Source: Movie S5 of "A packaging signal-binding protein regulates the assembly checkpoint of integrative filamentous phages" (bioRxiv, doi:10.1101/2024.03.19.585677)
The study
The authors examine how the filamentous phage ϕLf-UK is assembled in its bacterial host, Xanthomonas campestris (strain Xcc-TcR). They study PSB15, a small phage-encoded protein, and the packaging signal (PS), a DNA hairpin that marks the phage genome for packaging.

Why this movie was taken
It is one of seven live recordings comparing GFP-PSB15 under different conditions. From the order of the text, this one should be unmutated GFP-PSB15 in cells infected with PS(-) phage, whose PS is replaced by its antisense sequence; the caption does not confirm this, and Movie S4 should be the F15A mutant of PSB15. Bacteria carrying the pGII plasmid were infected for 30 min (multiplicity of infection 1) and imaged in agarose by TIRF microscopy, which shows only about 100 nm next to the coverslip. The grey signal should be GFP-PSB15. The inner membrane was stained with FM4-64 and outlined; whether the green line at the right edge is part of this outline is unsure. Single small panel, 1 frame per second; the printed clock appears to run 00:01 to 00:30 (s). No scale bar is visible in the frames shown.

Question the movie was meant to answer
Where and when does GFP-PSB15 signal appear in the cell, and how long does it last?

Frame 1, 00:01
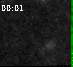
Filamentous phages such as ϕLf-UK leave their host without lysing it. In well-studied relatives, single-stranded phage DNA coated with a phage binding protein is brought to an assembly machine in the inner membrane, where coat proteins replace the binding protein as the virion is extruded. The PS hairpin selects that DNA and marks the end that enters first. PSB15 is a candidate link between the hairpin and the membrane, and GFP-PSB15 lets us follow it. Because TIRF excites only about 100 nm beside the coverslip, a molecule held at the nearby envelope should appear as a lasting spot, while one diffusing through the cytoplasm should blur or leave.

If this is the PS(-) infection, the phage genome lacks a proper hairpin, so the recording tests whether PSB15 still reaches the membrane, and whether it stays, without its normal DNA partner.

At 1 s, little GFP-PSB15 is concentrated in the illuminated layer: one weak, diffuse patch rises just above a noisy background, with a fainter glow at the field's edge. The patch is probably a small, loose group of molecules near the membrane, but cell background or noise could contribute. One frame cannot show whether it is bound or passing through.

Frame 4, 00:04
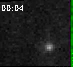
GFP-PSB15 is now gathering at one site near the envelope. The loose patch spreads into a faint haze at 2 s without a clear loss of total signal, so those molecules probably loosened and moved apart within the illuminated layer rather than leaving it. A focus then emerges within that haze at 3 s and is clearly brighter and more compact at 4 s, while the rest of the field stays near background.

The total signal around the site about doubles between 2 and 4 s, so the focus is more than the old haze pulling together. A rise this fast cannot be new synthesis, because GFP takes minutes to mature (about 5 min in one E. coli strain; PMC3796512). PSB15 already in the cell must be arriving, either as molecules captured one after another at a membrane site or as a preformed cluster moving closer to the coverslip, where TIRF excitation is stronger. The nearly fixed position over two frames fits capture, but is too short to prove it.

If these are PS(-) cells, PSB15 can reach the envelope region without the normal hairpin. Whether it can stay there is still open.

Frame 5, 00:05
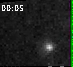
GFP-PSB15 is still building up at the same site near the envelope. The focus has a brighter core than a second ago, and its centre has hardly moved since it emerged at 3 s. A free protein of this size typically crosses a bacterial cell in well under a second, so three seconds in one place suggests that PSB15 is tethered, or part of a complex too large to move quickly. Bleaching can only dim the spot, so the rise means that more molecules are arriving or that the cluster is still settling closer to the coverslip.

A faint, uneven haze now spreads further around the core. It may be PSB15 loosely associated with nearby membrane, or simply blur from a brighter source.

If this is the PS(-) infection, PSB15 can concentrate here for at least a few seconds without the normal hairpin, perhaps through its own affinity for the membrane or a membrane protein. Nothing yet shows release.

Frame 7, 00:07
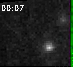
A second, weaker GFP-PSB15 pool enters the illuminated layer while the first assembly holds. Close to the field's edge, a faint haze at 6 s is followed at 7 s by a focus about twice as bright. Unlike at the first site, it does not sharpen in place: the focus at 7 s lies about its own width from the haze and further from the first assembly. If they are the same molecules, this is a small cluster moving along or near the envelope as it comes deeper into the TIRF layer; a separate cluster arriving nearby is also possible. The movie cannot show whether it shares a cell with the first.

The first focus has stopped brightening but stays in place, now about four seconds after it emerged. PSB15 there may have filled its binding sites, or arrivals may balance loss and bleaching. Its surrounding haze weakens only slightly more than the core from 5 to 7 s, so a loosely held pool cannot be told from blur around a bright source.

If these are PS(-) cells, brief retention without the normal hairpin looks firmer; release is still unseen.

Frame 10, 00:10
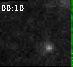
GFP-PSB15 now shows two behaviours, one pool held in place and one moving. The weak second patch does not settle. From 7 to 10 s it shifts in the same general direction every second, away from the first site, and ends as a diffuse glow at the field's edge. While fully in view it covers roughly 0.7 to 1.4 focus widths per second. If that width is near the diffraction limit, the patch is far slower than free GFP in bacterial cytoplasm (3-14 µm²/s in E. coli; PMC3182251). It is more likely a cluster sliding along the envelope or a large complex drifting nearby than single free molecules. Three steps cannot separate directed transport from chance diffusion, and the steady first focus argues against movement of the whole field.

The first focus keeps its position about seven seconds after it emerged, which strengthens tethering. It dims slightly at 8 s, recovers at 9 s and is about a third weaker at 10 s, with a fainter core in a broad haze. Recovery at 9 s rules out bleaching alone for the earlier dip, so molecules may be exchanging or the complex may be shifting in depth. The 10 s drop could begin release, but one frame cannot show it.

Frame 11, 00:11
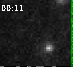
The first GFP-PSB15 assembly has not been released. Its focus regains a bright, compact core at 11 s in the same place, about eight seconds after it emerged, so the weakening at 10 s was a fluctuation rather than the start of departure. Bleached GFP would not normally recover like this. Either molecules are exchanging at a lasting site, or a tethered complex is moving slightly in depth, where a few tens of nanometres change TIRF excitation noticeably; noise, GFP blinking and small focus shifts could add to it.

The mobile pool is also brighter and tighter, and has slid sideways along the field's edge instead of continuing straight out. This turn weakens directed transport in one line and fits a loose cluster wandering near the envelope, although the edge cuts it off and hides its true centre.

If these are PS(-) cells, PSB15 can hold a membrane-proximal site for many seconds without the normal hairpin, and its release remains unseen.

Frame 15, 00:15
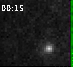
The two GFP-PSB15 pools now part ways: the mobile one fades from the illuminated layer while the anchored one stays. At the field's edge, the loose cluster weakens from 12 s. It stays close to the same stretch of edge to 14 s, then spreads by 15 s into a faint haze only a little above noise. It may have dispersed, moved deeper into the cell or slipped out of view. Bleaching alone is less likely because the first focus keeps its brightness, although a cluster of only a few molecules could bleach away.

The first focus has held its place for about 12 seconds since it emerged. Its core softens at 13 s and sharpens again by 15 s, another fluctuation without net loss. PSB15 there is probably bound to something lasting in or near the membrane. The other cluster may have paused at the edge without being held as long, but the cut-off view cannot show whether it engaged a site. If these are PS(-) cells, retention without the normal hairpin is possible but not guaranteed for every cluster.

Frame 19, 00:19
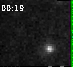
The anchored GFP-PSB15 assembly persists, now about 16 seconds after it emerged. Its core is bright at 16 s, dims at 18 s and recovers by 19 s, while its centre wanders by no more than about its own width. This repeats the earlier fluctuations without net loss, so PSB15 appears to be held at a lasting site. The movie cannot tell whether the same molecules stay bound throughout or new ones replace those that leave, since both would keep the focus bright.

At the field's edge, a faint diffuse glow lingers, barely above noise at 16 s and clearest at 18 s. Some mobile PSB15 therefore probably remains in or near the TIRF layer, so the pool had not fully dispersed or bleached, but the glow is too weak and too close to the edge to identify as the same cluster.

If these are PS(-) cells, the missing hairpin does not prevent prolonged retention here. It could still matter for a later step, such as release, which has not been seen.

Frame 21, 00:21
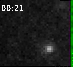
The anchored GFP-PSB15 assembly stays at its site, now about 18 seconds after it emerged. Its core is somewhat dimmer at 20 and 21 s than at 19 s, but its centre has not moved and the dip is within the range from which it has recovered before, so this is not yet release. If the decline continues, gradual loss of molecules or bleaching would become likelier than exchange or small depth changes. A weak haze remains beside the core, perhaps PSB15 loosely associated with the neighbouring membrane.

At the field's edge, the faint glow persists through 20 s and reaches slightly further into view at 21 s. Its presence over four frames makes noise less likely and fits some mobile PSB15 lingering near the envelope, though the movie cannot show that it is the earlier cluster. It has not formed a focus, so the two pools still differ in how firmly they are held.

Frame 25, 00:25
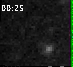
The anchored GFP-PSB15 assembly may now be starting to lose molecules, about 22 seconds after it emerged. It holds its brightness through 22 and 23 s, so the slight dip at 20 to 21 s was not a steady decline. The core then weakens at 24 s and again at 25 s, while its centre stays in place. Fading without sideways movement argues against the whole complex sliding along the membrane. It fits PSB15 leaving a fixed site faster than it is replaced, the complex moving slightly deeper, or several GFPs bleaching. The core at 25 s is about 40% below its usual level and lower than at the 10 s dip, the deepest from which it has recovered, and this is its first weakening over two successive frames to such a low. Loss is therefore likelier than before, but two dim frames do not yet establish release.

At the field's edge, the mobile PSB15 shrinks to a trace near background, never having settled there.

If these are PS(-) cells, PSB15 can stay near the membrane for over 20 seconds without the normal hairpin. Whether it then lets go depends on whether this core recovers.

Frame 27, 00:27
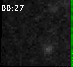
The anchored GFP-PSB15 assembly drops sharply in signal at 27 s, about 24 seconds after it emerged, but it is not gone. The core holds at 26 s, still below its usual level, so the decline that began at 24 s is stepped rather than smooth. Within the next second it falls to about a third of that usual level, a faint centre in a diffuse haze, still at the same site. Uneven losses in place fit PSB15 molecules letting go in groups, or the complex moving deeper, better than gradual bleaching of many GFPs. If the cluster holds only a few molecules, though, bleaching would also be stepped. The signal is now about half that of the 10 s dip, so earlier recoveries no longer predict another one, but release remains unproven.

A weak, diffuse patch also appears at 27 s a little inside the field's edge, away from the anchored site. It may be mobile PSB15 wandering back into the TIRF layer. It is unlikely to be material shed from the focus, since nothing is seen travelling between them, but one-second sampling could miss fast diffusion.

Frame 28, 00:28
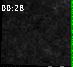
The anchored GFP-PSB15 assembly has now all but left the illuminated layer, about 25 seconds after it emerged. Its core is gone at 28 s, leaving at most a faint haze at the old site, lower than the weak point at 10 s from which it recovered. The loss runs over about five seconds, with drops at 24 to 25 s, a brief hold at 26 s and a final collapse at 27 to 28 s, after some 20 seconds without net decline. No compact spot appears nearby. This favours PSB15 detaching and dispersing in stages, or the complex moving deeper into the cell, over slow bleaching of many GFPs, which should have dimmed the focus throughout. Stepwise bleaching of a few molecules could still explain it if the cluster is small.

The weak patch near the field's edge also fades to little above noise, so it was transient. Because both signals fall together, a small focus change could contribute.

If these are PS(-) cells, the missing hairpin does not hold PSB15 at the membrane indefinitely, but one dark frame cannot prove lasting release, or show that release accompanied phage assembly.

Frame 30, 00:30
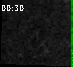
The GFP-PSB15 assembly does not return: its site stays near background through 29 and 30 s, with at most a faint trace close to noise. The earlier low at 10 s reversed within a second, whereas this one lasts three frames, so sustained loss from the illuminated layer is now better supported than another fluctuation. PSB15 has probably detached and dispersed, or its complex has moved deeper into the cell. Bleaching of the last few GFPs or a lasting focus change could still keep the site dark, and no new focus forms here to show that fresh PSB15 could be captured.

In this recording, then, PSB15 gathers within seconds, stays at one membrane-proximal site for about 24 seconds and disappears in steps over roughly the last five seconds of that stay. If these are PS(-) cells, neither that stay nor the loss strictly requires the normal hairpin. Whether the hairpin changes how often or how long PSB15 stays needs comparison with PS(+) cells, and this movie does not show phage assembly itself.

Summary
Filamentous phages are extruded through the host envelope without killing the cell. The packaging hairpin marks the DNA, and PSB15 is a candidate for linking it to the inner membrane. TIRF reports only GFP-PSB15 close to the coverslip, so a lasting spot suggests a molecule held near the envelope. Here, a loose PSB15 patch at 1 s spread into a haze at 2 s without a clear loss of total signal. A focus emerged within it at 3 s and brightened through 5 s, too fast for new GFP synthesis, so existing PSB15 was probably arriving. It stayed at that site until about 27 s, dimming and recovering several times with no net decline from 5 to 23 s. A weaker, mobile pool appeared at 6–7 s, moved to the field's edge by 10 s, turned along it and faded to a faint haze by 15 s; a weak glow lingered there to about 23 s, and a brief patch appeared at 27 s. The anchored focus weakened at 24–25 s, held at 26 s, collapsed at 27–28 s and did not return by 30 s. PSB15 probably detached or moved deeper, though bleaching or a focus change remains possible.

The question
The movie answers this partly. When and how long are fairly clear for one focus: it emerges at 3 s, is bright at 7 and 15 s, weaker at 25 s, and near background from 28 to 30 s, giving about 24–25 s. Where is less clear. The focus keeps one site, shifting by only about a third of its width, within about 100 nm of the coverslip. This fits the inner membrane, but no cell outline can be read reliably, so neither membrane binding nor pole versus side is shown. The end is loss of signal, not proven release. One focus cannot give a typical lifetime: in the paper's companion recordings, whose conditions are not confirmed here, one focus lasts about 10 s in S6 and about 12 s in S7, while those in S2 and S3 are still visible after 90 s. If these are PS(-) cells, the normal hairpin is not strictly required for this stay or its end; its effect needs comparison with many foci in PS(+) cells.

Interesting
1. The anchored focus dims and recovers within a second or so (10–11 s, 18–19 s). PSB15 may exchange at a lasting site, or a tethered complex may shift in depth. Companion foci flicker similarly, so this is not special to this recording and may partly be blinking or noise. Confidence is moderate that the fluctuations are real, low about the cause. Test: photobleach the focus and measure recovery, with a fixed membrane marker as a depth control.

2. One pool is held while another moves about a focus width per second, probably too slowly for free GFP. Only some PSB15 may carry a partner, or docking sites may be few. Confidence is low to moderate, because the mobile pool is weak and cut off by the edge. Test: track many particles while co-labelling phage DNA and candidate membrane partners.

3. After some 20 s without net decline the focus disappears in steps over about five seconds, and no PSB15 refills the site by 30 s. The complex may come apart in stages or move deeper, or its docking site may be lost. The flat signal beforehand, and companion foci lasting over 90 s if exposure was the same, argue against slow bleaching unless exchange replenished them. Confidence is low from one event. Test: vary laser exposure to separate bleaching from departure, and record longer for recapture.

